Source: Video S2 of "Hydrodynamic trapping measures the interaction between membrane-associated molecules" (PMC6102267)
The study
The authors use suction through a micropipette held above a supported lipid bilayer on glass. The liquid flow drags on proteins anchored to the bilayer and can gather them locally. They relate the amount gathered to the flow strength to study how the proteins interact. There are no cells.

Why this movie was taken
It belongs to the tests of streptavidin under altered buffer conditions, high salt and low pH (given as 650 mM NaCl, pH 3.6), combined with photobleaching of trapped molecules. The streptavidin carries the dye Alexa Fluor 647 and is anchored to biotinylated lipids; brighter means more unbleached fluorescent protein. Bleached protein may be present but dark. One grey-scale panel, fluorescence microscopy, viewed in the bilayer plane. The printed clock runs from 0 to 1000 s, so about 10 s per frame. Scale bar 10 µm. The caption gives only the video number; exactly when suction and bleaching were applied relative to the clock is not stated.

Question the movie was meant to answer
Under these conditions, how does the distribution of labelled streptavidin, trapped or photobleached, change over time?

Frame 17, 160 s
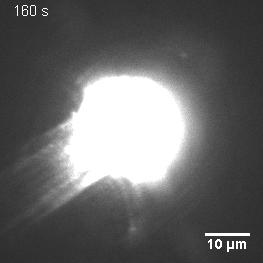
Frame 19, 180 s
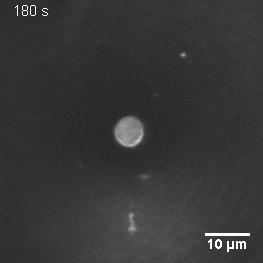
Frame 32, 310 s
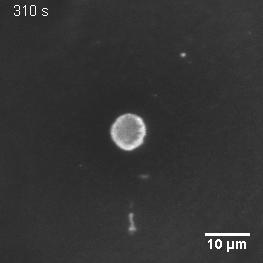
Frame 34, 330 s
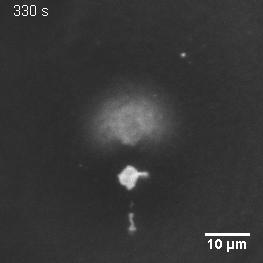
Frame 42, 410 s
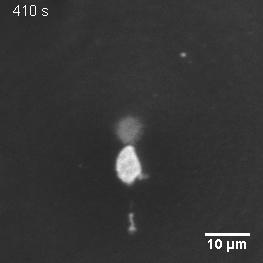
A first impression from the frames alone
Strong light turns a reversibly packed streptavidin layer into a lasting, immobile region that excludes mobile protein. Seen: the first patch, trapped without a strong pulse, disperses within tens of seconds of release (frames 8-12). The disc present after the pulse (frame 19) takes up almost no newcomers during 130 s of trapping. It stays in place when the trap leaves (frames 34-42), is wrapped by mobile protein without mixing (frames 43-56), and ends as a sharp dark silhouette that admits no visible protein for over 200 s (frames 80-101). Known: excited dyes can make reactive oxygen that crosslinks proteins or oxidises lipids. Inference: photocrosslinking of dense dye-labelled protein, pinning to the glass, or both. This would also mean that bleaching a trapped layer to measure exchange can create the arrest being measured. The core's residual fluorescence through frame 56 favours retained protein over a bare hole, but after the second pulse damaged bilayer would look the same.

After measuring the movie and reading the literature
Bleaching freezes a packed streptavidin layer in place
In one movie, the one suction-packed patch of streptavidin that was hit with strong light stayed put on release and later showed as a dark disc that freely moving protein did not visibly enter, whereas three patches released without that light mostly spread away; the authors report this light-induced arrest themselves.

Two limits come first. No unpulsed patch was held as long as the arrested disc (about 250 s; the best control is 120 s), and the pulse was never given to dilute protein. And one test went against the general claim: the protein packed round the core before the second strong pulse was not arrested, since its ground later reads the same as outside (51.6 and 51.6).

What is seen is one disc. Suction gathers streptavidin on the bilayer into bright patches. Three of three accumulations that had no strong pulse mostly spread after release: the first patch, the shell that formed round the arrested disc, and the third patch. Two of the three left small immobile residues, so reversibility without light is not complete. The one disc hit by pulse 1 stayed when the trap moved. Its core did not brighten as a shell grew round it (142 to 132 against 66 to 142), nor when it was wrapped again. After pulse 2 it was dark, and remained at 42.1 +/- 0.14 for 220 s while protein from the neighbouring patch passed on both sides. The first reader's observation is confirmed, with these qualifications.

The disc was still fluorescent between the pulses, so it held immobile protein then; that it still did after pulse 2 is inference. The silhouette is about the size of the first disc (14.9 against 14.3 px radius) but overlaps it only 80% and is 28% larger than the isolated core. The core also dims steadily, by bleaching or loss, and its texture was already stable before the pulse, so the pictures alone do not prove that light caused the arrest. The authors' statement that bleaching was required makes light the likely trigger. Crosslinking, crystallisation and pinning are all untested.

The source paper reports the result and cites this movie: bleaching trapped streptavidin at high salt and low pH makes it immobile, mechanism unclear, possibly crystallisation. Supplementary Figure S1, viewed enlarged, shows the core and rim, the ring, the dispersing neighbour and the dark silhouette. Its images come from an Alexa 488 channel, so the brief's Alexa 647 may not apply. Figure 2 shows only ordinary trapping.

That a bleaching pulse can solidify a dense protein phase is also in print for silk condensates. What remains is the unarrested second annulus, a single case that saturated frames partly hide. The other two movies have no bleaching. Interest is low.

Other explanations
Light-triggered 2D crystallisation or non-covalent aggregation (about 0.4; the authors' suggestion). For: apparent crystallisation after bleaching without trapping, and the need for high salt and low pH. Against: no lattice or facets resolved. Untested.
Covalent photocrosslinking (about 0.35). For: bleaching can attach dye conjugates to protein surfaces (LAPAP). Against: no chemical test; does not explain the reported salt and pH requirement; annulus not arrested. Untested.
Pinning to glass or damaged lipid, protein retained (about 0.2, may co-occur). For: the disc never slides, and small residues pin even without a pulse. Against: the wider illuminated area stays permeable.
Jamming by long holding without light (about 0.1). For: held about 250 s against 120 s; texture already stable before the pulse. Against: the third patch and the shell (held about 130 s) mostly disperse; no newcomers enter the core straight after the pulse, though a packed disc might show that anyway.
Bare bilayer hole (about 0.05 before pulse 2). Against: fluorescent for 370 s. After pulse 2 it is not excluded (about 0.15).
Drift, display or splicing artefact (<0.02): fixed spot stable.

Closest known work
PMC6102267 (opened): nearest. Same movie, same arrest, same unbleached control, same silhouette pictured. Left as new: only the fate of the second annulus (1 case) and the measurement of exclusion.
PMC11258780 (opened in part): laser pulses used for bleaching cause near-instant gelation of spidroin condensates; labelled protein does not recover. Same idea, light arrests a dense protein phase; different protein and not on a membrane.
PMC10805099 (opened in part): LAPAP, bleaching radicals bind dye conjugates to surfaces; different, deliberate attachment to a solid scaffold.
PMC11095223 (abstract only): photosensitiser crosslinking of aggregated proteins in cells.
PMC2987815 (abstract only): light-induced unbinding of labelled proteins, the opposite outcome.

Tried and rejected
First silhouette mask picked the wrong region; redone. The streak near y=176 was rejected as a fiducial (overlapped by trapped protein); the upper spot was used. Late uptake into the core: none detected, with annulus refilling as positive control. Texture correlation as a test of arrest: uninformative, already stable before the pulse. 'Unpulsed patches are fully reversible' was narrowed: 2 of 3 leave residues. 'Silhouette equals the first disc' was narrowed: IoU 0.80, 28% larger than the isolated core. Ten title-and-abstract searches gave no closer paper on bilayers.

